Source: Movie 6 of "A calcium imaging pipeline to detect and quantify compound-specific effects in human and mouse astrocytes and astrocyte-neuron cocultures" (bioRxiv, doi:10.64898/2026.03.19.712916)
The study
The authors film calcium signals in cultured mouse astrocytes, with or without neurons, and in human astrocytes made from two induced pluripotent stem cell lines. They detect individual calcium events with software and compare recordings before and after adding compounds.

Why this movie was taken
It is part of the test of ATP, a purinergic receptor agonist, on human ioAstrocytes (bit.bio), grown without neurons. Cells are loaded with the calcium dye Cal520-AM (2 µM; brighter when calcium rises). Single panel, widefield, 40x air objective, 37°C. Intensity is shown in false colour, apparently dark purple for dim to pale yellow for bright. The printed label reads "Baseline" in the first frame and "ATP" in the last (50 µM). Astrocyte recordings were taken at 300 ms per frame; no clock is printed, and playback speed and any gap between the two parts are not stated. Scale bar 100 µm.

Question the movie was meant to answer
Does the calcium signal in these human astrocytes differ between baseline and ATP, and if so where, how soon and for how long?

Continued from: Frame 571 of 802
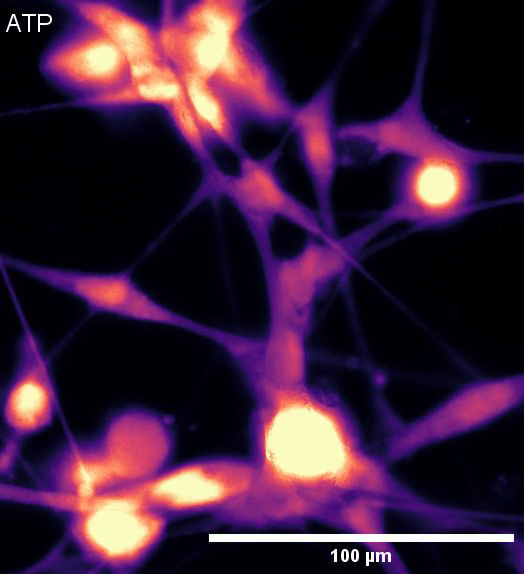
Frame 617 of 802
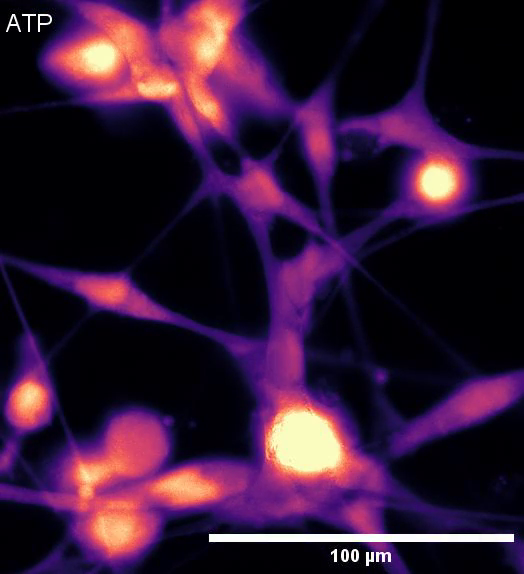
The astrocytes' ATP response is now ending in its last holdouts, about 52 s after the shared rise if no frames were skipped. The lower of the lower-left rounded cells stays at the display ceiling for roughly 7 s while its saturated area shrinks, then falls to an intermediate level over the next 7 s. This resembles the right-hand spindle's late drop, so release or calcium entry probably wanes there and pumps take over, although part of the decline was hidden by saturation. The upper rounded cell recovered about 30 s earlier. The two are close but separated by a narrow gap with a small bright body between them, so their difference shows individual timing and says little about coupling.

The nearby elongated arm and the upper cluster's right lobe fade more gradually, and the left-edge cell dims slightly. The large low cell stays saturated in its core, but its bright area shrinks by about a quarter; it was often saturated before ATP, so this need not be a prolonged response.

The flat cells creep down by no more than about a tenth, apparently near a new balance of leak and pumping. No transient appears, so suppression continues, perhaps through desensitised receptors as well as unfilled stores.

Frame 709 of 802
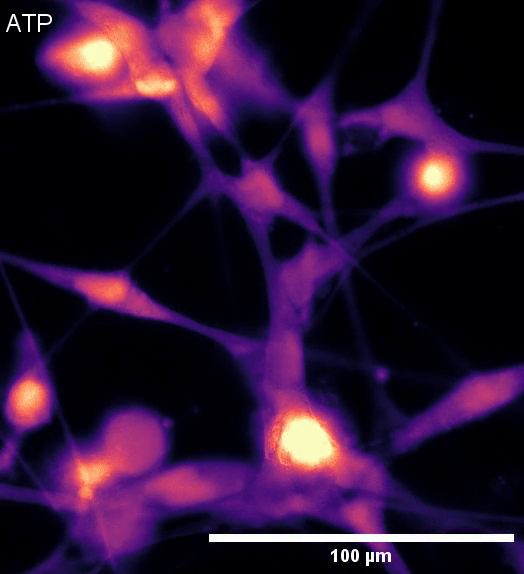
The astrocytes are finishing their recovery from ATP, about 80 s after the shared rise if no frames were skipped, and the flat cells still start no new transient. The lower of the lower-left rounded cells keeps falling for roughly 10–14 s, then levels off near its rounded neighbour. The elongated arm beside it fades along a similar slowing course. Such a curve fits pumps acting on a shrinking calcium load as release or entry dies away.

The large low cell retreats more clearly: its saturated area pauses for several seconds, shrinks by about a third, recovers very slightly and then shrinks again, leaving a bright core. The small rebound hints that this cell is beginning to oscillate, so either a late ATP response or its usual plateau could be ending. The upper-right rounded body's core also shrinks, while the upper-left one barely changes.

The flat cells go on dimming slowly, by amounts from almost nothing to nearly a fifth. Bleaching or dye loss may contribute to that slow fade, but cannot explain the steeper falls in single cells. Their silence, far longer than baseline gaps across the network, strengthens the case for suppression, probably by desensitised receptors or incompletely refilled stores.

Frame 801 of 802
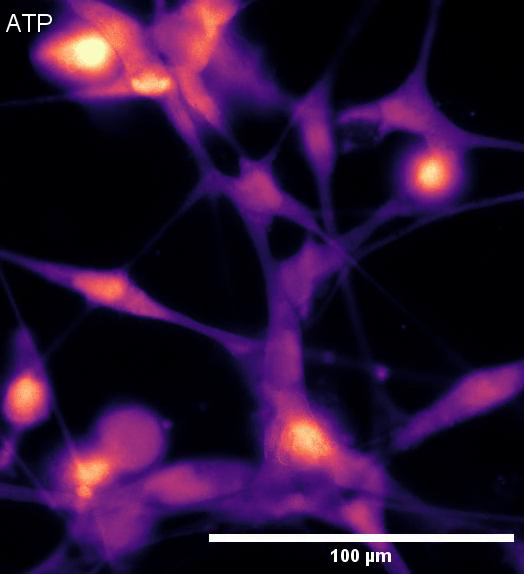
The large low rounded cell breaks the post-ATP silence: it clears calcium, then raises it again. Its saturated core shrinks almost to nothing over about 9 s, expands at the display ceiling over the next 10 s or so, holds for several seconds, then falls below the ceiling within about 5 s, to its lowest level here, if no frames were skipped. Its stores must therefore be refilled enough for IP3-driven release, or calcium entry has resumed. Lingering ATP could drive such an oscillation, but this cell was also active at baseline.

Neither the column above nor the flat cells beside it follow, so they may still be refractory, or coupling is weak. The upper-right rounded body fades slowly, the upper-left one stays saturated in its core, and a patch in the upper cluster clears a little more near the end.

Suppression is therefore not universal. About 107 s after the shared rise, the ATP peak is over in most cells, but their spontaneous signalling has not returned.

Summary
These human astrocytes regulate cytosolic calcium individually, probably releasing it from the ER through IP3 receptors and pumping it back or out. At baseline (frames 1–401, about 120 s at 300 ms per frame if none were skipped), they fired asynchronously: bodies saturated and recovered, and processes carried waves at roughly 10–20 µm/s over tens of micrometres, some apparently passing between neighbours. For about 12 s after the ATP label appeared, cells mostly recovered from earlier firing and only a few were active. Loosely held rounded cells then swung about 13 µm, probably as fluid arrived, and about 2 s later calcium rose across the network (around frames 439–449). Nearly every cell responded, a few with a short delay, which fits dissolved ATP acting on P2Y receptors; in fetal human astrocytes these carry the whole ATP response (PMC5601250), though P2X entry is not excluded here.

Most bodies stayed at the display ceiling for at least 6 s, then recovered at different times, the last clear ATP holdout falling about 52 s after the rise. By about 107 s, most were near their brightness just before the rise, some dimmer, but only the large low rounded cell had visibly fired again.

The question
Partly answered. The signal clearly differs: baseline activity is scattered (frames 101–401), never filling more than about 4% of the field at the display ceiling, whereas the ATP response takes in about 27% within roughly 3 s, across bodies and many processes (frames 441–451). It begins about 2 s after the presumed fluid arrival and about 12 s after the label change. True latency is uncertain because addition is unmarked, but the label seems to mark the start of the second recording: in the paper's other human ATP movie, calcium also rises only some 5 s after it appears. Elevation lasted from under 20 s to about 50 s in most cells (frames 447–617), followed by unusual quiet through frame 801. Saturation hides peak size. Without a vehicle addition or receptor blocker, this single field cannot separate ATP from flow or identify the receptor.

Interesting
1. Spontaneous signalling almost stopped after ATP, although most cells had returned to near their level just before the rise (frames 617–801). Desensitised receptors or unfilled stores could explain this. I am fairly confident of the quiet, but not of its cause; activity was already sparse in the 9 s before the fluid arrived, and a slow dimming may reflect bleaching. Test: give a second ATP pulse at intervals, with and without washout, include a vehicle addition, and measure ER calcium directly.

2. The neighbouring lower-left rounded cells recovered about 30 s apart (frames 501–617), and the right-hand spindle switched off at yet another time. Cells may differ in receptors, store-operated entry or pumping. The difference is clear, although saturation blurs its timing. Test: repeat in calcium-free medium with a lower-affinity dye, to see whether the long responders shorten to match the others.

3. One slender process twice lit from its distal thread inward to the crossing (frames 77–91 and 209–237), the second time going on to the upper cluster at about 18 µm/s before its small neighbour flooded. The thread, or an unseen cell beyond it, may be a favoured trigger site. I am fairly confident of the direction, less so of any coupling, because the small cell had already begun to rise. Test: image a wider field and uncage IP3 at each end, with gap-junction blockers or apyrase.

